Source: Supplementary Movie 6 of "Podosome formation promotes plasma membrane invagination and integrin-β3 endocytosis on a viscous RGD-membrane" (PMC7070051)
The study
The authors grow rat embryonic fibroblasts (REF52) on a fluid supported lipid membrane carrying RGD, a peptide that binds integrin-β3. On it the cells make podosomes, small adhesions with an F-actin core and a surrounding ring of integrin. The authors ask how integrin is taken up there, and test the membrane-fission protein dynamin-2 (DNM2) and the curvature-sensing protein BIN1.

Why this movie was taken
It compares a control cell (shScramble, top row) with a BIN1-knockdown cell (shBIN1, bottom row). Left, grey: F-actin, labelled by BFP2-UtrCH. Right, pseudo-colour: DNM2-GFP as a ratiometric image (camera background subtracted, divided by the cell's own background), on the same scale for both cells; warmer, brighter colours mean more DNM2 relative to that background. White boxes (5 × 5 µm) mark the example region in each cell for following a podosome. One frame every 10 s; the printed clock runs from 0 to 200 s. Scale bar 5 µm.

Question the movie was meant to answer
Does lowering BIN1 affect F-actin or DNM2 at podosomes over time, and if so, how?

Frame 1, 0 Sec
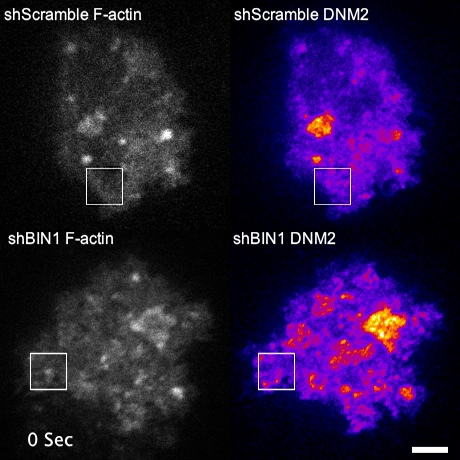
These REF52 fibroblasts grip RGD ligands that slide in a fluid lipid membrane. Because the ligands cannot resist sustained sideways pull, integrin-β3 adhesions probably cannot mature into focal adhesions, and the cells build podosomes instead, each with an actin core inside an integrin ring. Podosomes normally turn over within minutes, and here they are also candidate sites of integrin uptake. DNM2 assembles around the necks of membrane buds and cuts them by GTP hydrolysis; it also associates with podosome actin in other cells. BIN1 senses or shapes curved membrane through its BAR domain and binds dynamin through its SH3 domain, so its loss could reduce DNM2 recruitment, or could prolong DNM2's stay if fission or release is altered.

At time zero the control cell has a few compact F-actin foci. DNM2 is strongly enriched at one cluster and one nearby punctum, but only modestly at the brightest actin focus, so the two are not locked in proportion. The BIN1-knockdown cell already carries DNM2 at more sites, including a large patch over an actin-rich area, so BIN1 is not strictly required for DNM2 enrichment, assuming the knockdown is effective. The control box holds no distinct podosome; the knockdown box has a faint actin focus and small DNM2 spots. One frame of one cell each cannot separate faster recruitment from slower loss.

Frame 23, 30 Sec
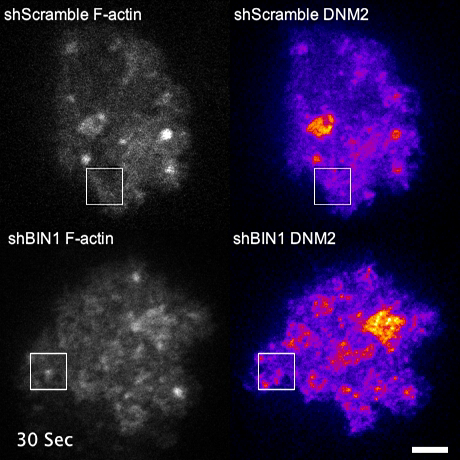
DNM2 is exchanging at individual adhesions faster than their actin cores turn over. In the control cell, the punctum just outside the box loses about 30% of its DNM2 within 30 s while its actin focus stays, so DNM2 can leave without the core collapsing. At the brightest actin focus, DNM2 forms a compact patch about as wide as the core, so if it sits on the membrane around the core, as integrin would, that ring is not resolved here. The larger cluster has opened a DNM2-poor gap near an actin-rich spot, which would fit actin locally displacing DNM2. Two actin foci near the far cell edge strengthen while the small central one changes little, so new cores are growing beside stable ones.

The knockdown cell keeps its large DNM2 patch while the actin there becomes less distinct, but DNM2 shrinks at the compact focus near its edge. DNM2 loss therefore still occurs with reduced BIN1, at least at some sites. Neither box shows a clear podosome assembling yet; the knockdown's small DNM2 spots only flicker.

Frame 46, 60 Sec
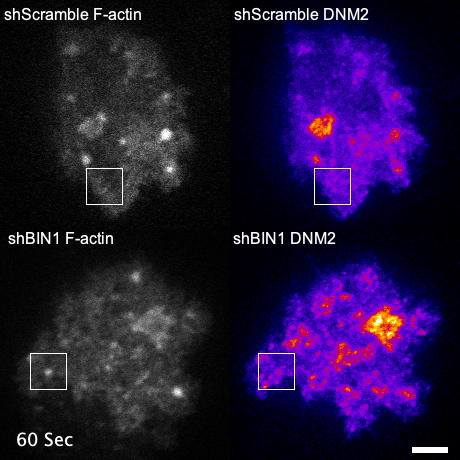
In the BIN1-knockdown cell, an actin core is condensing inside the box: the faint focus sharpens and brightens steadily over these 30 s, probably through local Arp2/3-driven polymerisation, as in other podosomes. DNM2 does not rise with it. Its small spots around the core keep shifting and, if anything, weaken, so early core growth here does not depend on a matching burst of DNM2.

The knockdown cell's large DNM2 patch persists but opens a small DNM2-poor centre, with broad, diffuse actin beneath it. At the compact edge focus DNM2 stays roughly a quarter to a third below its level at time zero, while the actin core there is slightly brighter, so losing DNM2 has not weakened that core.

In the control, DNM2 fills the gap in its main cluster again, and at the brightest core it drops by about a quarter after 40 s while that core stays bright. DNM2 is therefore rearranging around lasting actin, as the two edge cores continue to gain F-actin. The control box still has no distinct podosome, although actin inside it brightens faintly and diffusely by 50-60 s and the cell margin below advances slightly. Both cells retain their main DNM2 clusters, so no difference in lifetime is apparent yet.

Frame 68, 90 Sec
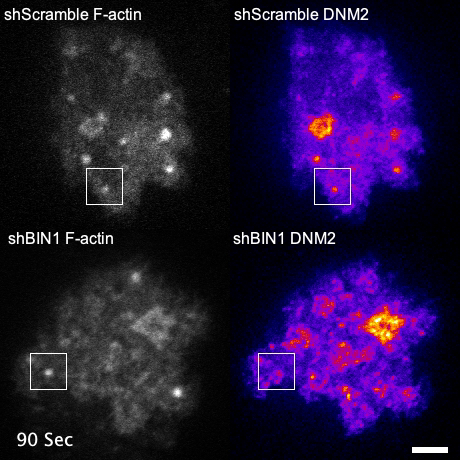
The control cell is now building the podosome its box was placed to follow. An actin core condenses from faint diffuse brightening and is recognisable by 70-80 s; a weak DNM2 spot appears at the same place in the same 70 s image and becomes a distinct punctum by 90 s. DNM2 therefore arrives as the core forms, perhaps recruited to curved membrane or by actin-linked partners. The faint actin at 50-60 s had no DNM2 counterpart, so actin may lead slightly, but 10 s sampling cannot settle the order. DNM2 also strengthens by about 40% at one core near the far edge as its actin grows. At the punctum just outside the box it recovers only slightly and stays well below its level at time zero.

The knockdown core keeps brightening, yet DNM2 at or beside it stays weak, well below the control punctum. This fits reduced DNM2 recruitment at new podosomes without BIN1, but two podosomes of different ages cannot establish it.

Meanwhile, actin in the knockdown's large DNM2 patch resolves into an irregular ring around a dim centre, resembling the DNM2 pattern, so the two probably share a scaffold there. Reduced BIN1 has not dispersed this large DNM2 assembly.

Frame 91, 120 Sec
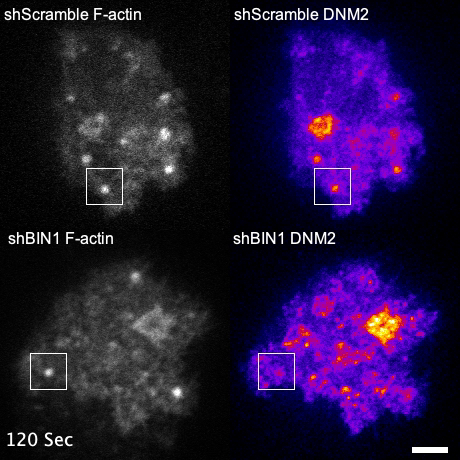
The control cell's new podosome is maturing with DNM2. In the box, the F-actin core strengthens steadily while the DNM2 punctum at the same spot becomes larger and stronger, so the two assemble together for at least 30 s. This looks like continued recruitment rather than one brief fission burst, although many short events below 10 s resolution could blend together.

The knockdown core stays compact and bright, yet DNM2 beside it only flickers, slightly stronger around 110 s and diffuse again by 120 s. Age alone now explains the contrast less well, because this core also lacked a comparable DNM2 rise while it was growing. Reduced recruitment without BIN1 fits, but control podosomes vary too: at the formerly brightest core, DNM2 weakens and the actin dims by 120 s.

The knockdown's large patch retains strong DNM2 and its DNM2-poor centre narrows, while its actin keeps an irregular ring. Any BIN1 dependence therefore probably differs between small podosomes and this assembly.

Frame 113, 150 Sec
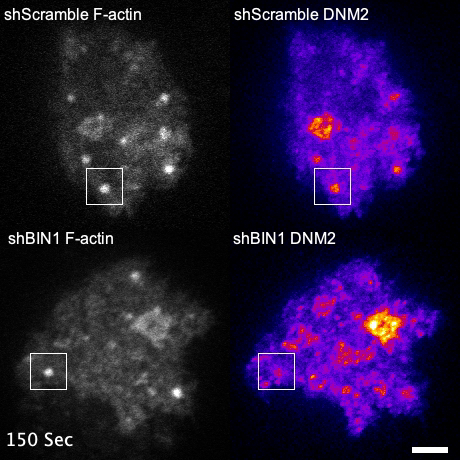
The control podosome is still building its core while its DNM2 is mainly being maintained. The F-actin core widens and its total signal grows by about 30% from 120 to 150 s, whereas the DNM2 punctum on it holds nearly level until 140 s and then becomes slightly broader and less regular. DNM2 has thus stayed there for about a minute, probably by continual exchange or repeated fission events, without following core growth step for step. Nearby cores vary: DNM2 weakens at the punctum just outside the box while its actin remains, and the formerly brightest core keeps fading as two smaller foci sharpen.

In the BIN1-knockdown cell, the boxed core gains F-actin at a similar pace, but DNM2 at it gains only a weak spot by 140-150 s. The other two distinct cores also carry modest DNM2, whereas stronger DNM2 puncta lie where no actin core is evident. This suggests that lowering BIN1 weakens the coupling of DNM2 to podosome cores without preventing either from assembling, although some control cores are DNM2-poor too. The large patch retains intense DNM2 as its actin ring becomes more filled, so BIN1 loss still does not disperse it.

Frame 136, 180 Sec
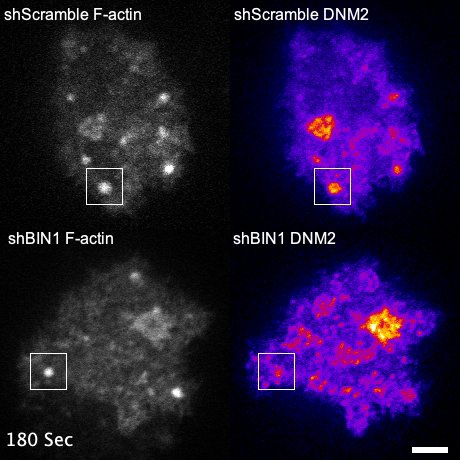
The control podosome is recruiting much more DNM2 as its core expands. From 150 to 180 s its F-actin signal grows by about half and its DNM2 by about three-quarters, and the DNM2 spreads from a compact punctum into a broad patch that covers and surrounds the core. This comes about 100 s after the core appeared, so DNM2 recruitment is not confined to early assembly. A probable cause is the growing membrane area around the widening core, offering more sites for DNM2.

In the BIN1-knockdown cell, DNM2 now gathers on the boxed core too: the weak spot sharpens over 160-180 s, with a second spot coming and going beside it, while the core itself keeps brightening slowly. This core has been distinct for about two minutes, so DNM2 can reach a podosome with reduced BIN1, but later and at only about half the control level or less. That favours slower or less efficient recruitment over a complete block; residual BIN1 or other SH3-domain partners could supply what arrives. The large patch keeps its intense DNM2 around a small DNM2-poor centre.

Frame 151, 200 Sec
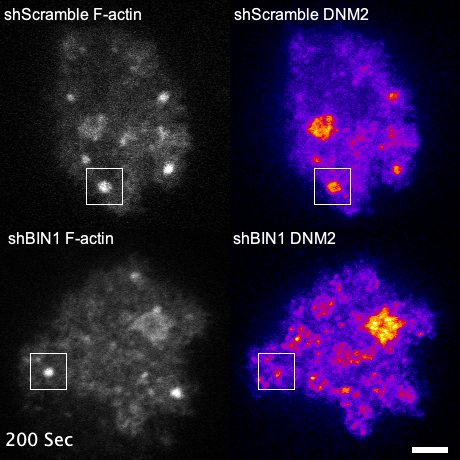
The control podosome has levelled off. Its F-actin core and the broad DNM2 patch on it change little from 180 to 200 s and keep all they had gained, so core and DNM2 expanded together and then stopped together. That supports a loose link between DNM2 and core size in this podosome. In the knockdown cell, the boxed core is still bright and gains slightly, with only a weak DNM2 spot, so the late arrival persists without building to the control level.

The same contrast extends beyond the boxes: several bright control cores carry compact DNM2 puncta, although two small cores have little, whereas the knockdown's brightest core has only modest, diffuse DNM2. Small DNM2 puncta elsewhere in the knockdown cell intensify or fade without matching actin cores. Its large patch stays intense while a compact actin focus stands out at the patch rim, perhaps a core starting there.

In these two cells, core assembly and persistence remain possible with less BIN1, but DNM2 enrichment at cores is weaker, probably through poorer recruitment or retention. Integrin uptake itself was not imaged, and more cells are needed.

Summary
REF52 fibroblasts gripping mobile RGD build podosomes: F-actin cores, probably made by Arp2/3, with integrin around them. DNM2, which cuts membrane necks, can assemble at the same sites. At 0 s both cells already hold a few cores and one large DNM2 assembly.

In the control box, a core condenses at about 70-80 s with a weak DNM2 spot on it, distinct by 90 s. The core grows until 180 s. DNM2 stays nearly level from 100 to 140 s, then spreads over and around the core, rising by about three-quarters from 150 to 180 s, and both hold to 200 s. This suggests sustained recruitment or repeated fission rather than one brief event. Elsewhere in this cell, two cores near the edge gain actin and DNM2, while the initially brightest core loses both, so podosomes turn over individually.

In the BIN1-knockdown box, a faint focus sharpens into a core by 60 s and keeps brightening to 200 s. DNM2 there remains weak, gathering into a small spot only from about 140-150 s. Both large DNM2 assemblies last throughout.

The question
Partly answered. Lowering BIN1 does not prevent F-actin cores from forming, growing or lasting: the knockdown core gains actin throughout 0-200 s. DNM2 enrichment at cores looks weaker and later. The control punctum is clear at 120, 150 and 200 s, whereas the knockdown core has little at 60-120 s and only a small spot at 150-200 s, about half the control level or less. DNM2 still concentrates elsewhere in the knockdown cell, so its coupling to cores seems affected rather than its ability to assemble. Each condition is one cell, some control cores are DNM2-poor, and knockdown efficiency and integrin uptake are not shown.

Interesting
1. Large DNM2 assemblies lie over broad or ring-like actin in both cells for 200 s. They are probably clathrin-rich integrin clusters that hold DNM2 independently of BIN1: another cell of this study has similar large DNM2 clusters carrying clathrin and RGD, and clathrin, AP2 and dynamin-2 occur at RGD clusters on such membranes (PMC4846324). Persistence is clear, identity here is a guess. Test: image clathrin and integrin-β3, and use FRAP to measure DNM2 exchange.

2. The knockdown's bright core near the cell edge has strong DNM2 at 0 s, about half of it by 40 s, and only diffuse DNM2 at 120 and 200 s, while its actin brightens. High DNM2 may be unnecessary for keeping a core, and BIN1 may help retain it. Sure of the loss, unsure of the cause, since a control punctum also loses DNM2 over a lasting core. Test: inhibit dynamin acutely, and re-express BIN1 with or without its SH3 domain.

3. The knockdown has many small DNM2 puncta without evident cores, some already at 0 s. They could be ordinary endocytic pits, stalled fission sites or redirected DNM2. Low confidence, since cells vary and each is scaled to its own background. Test: label AP2 and measure punctum lifetimes across many cells.

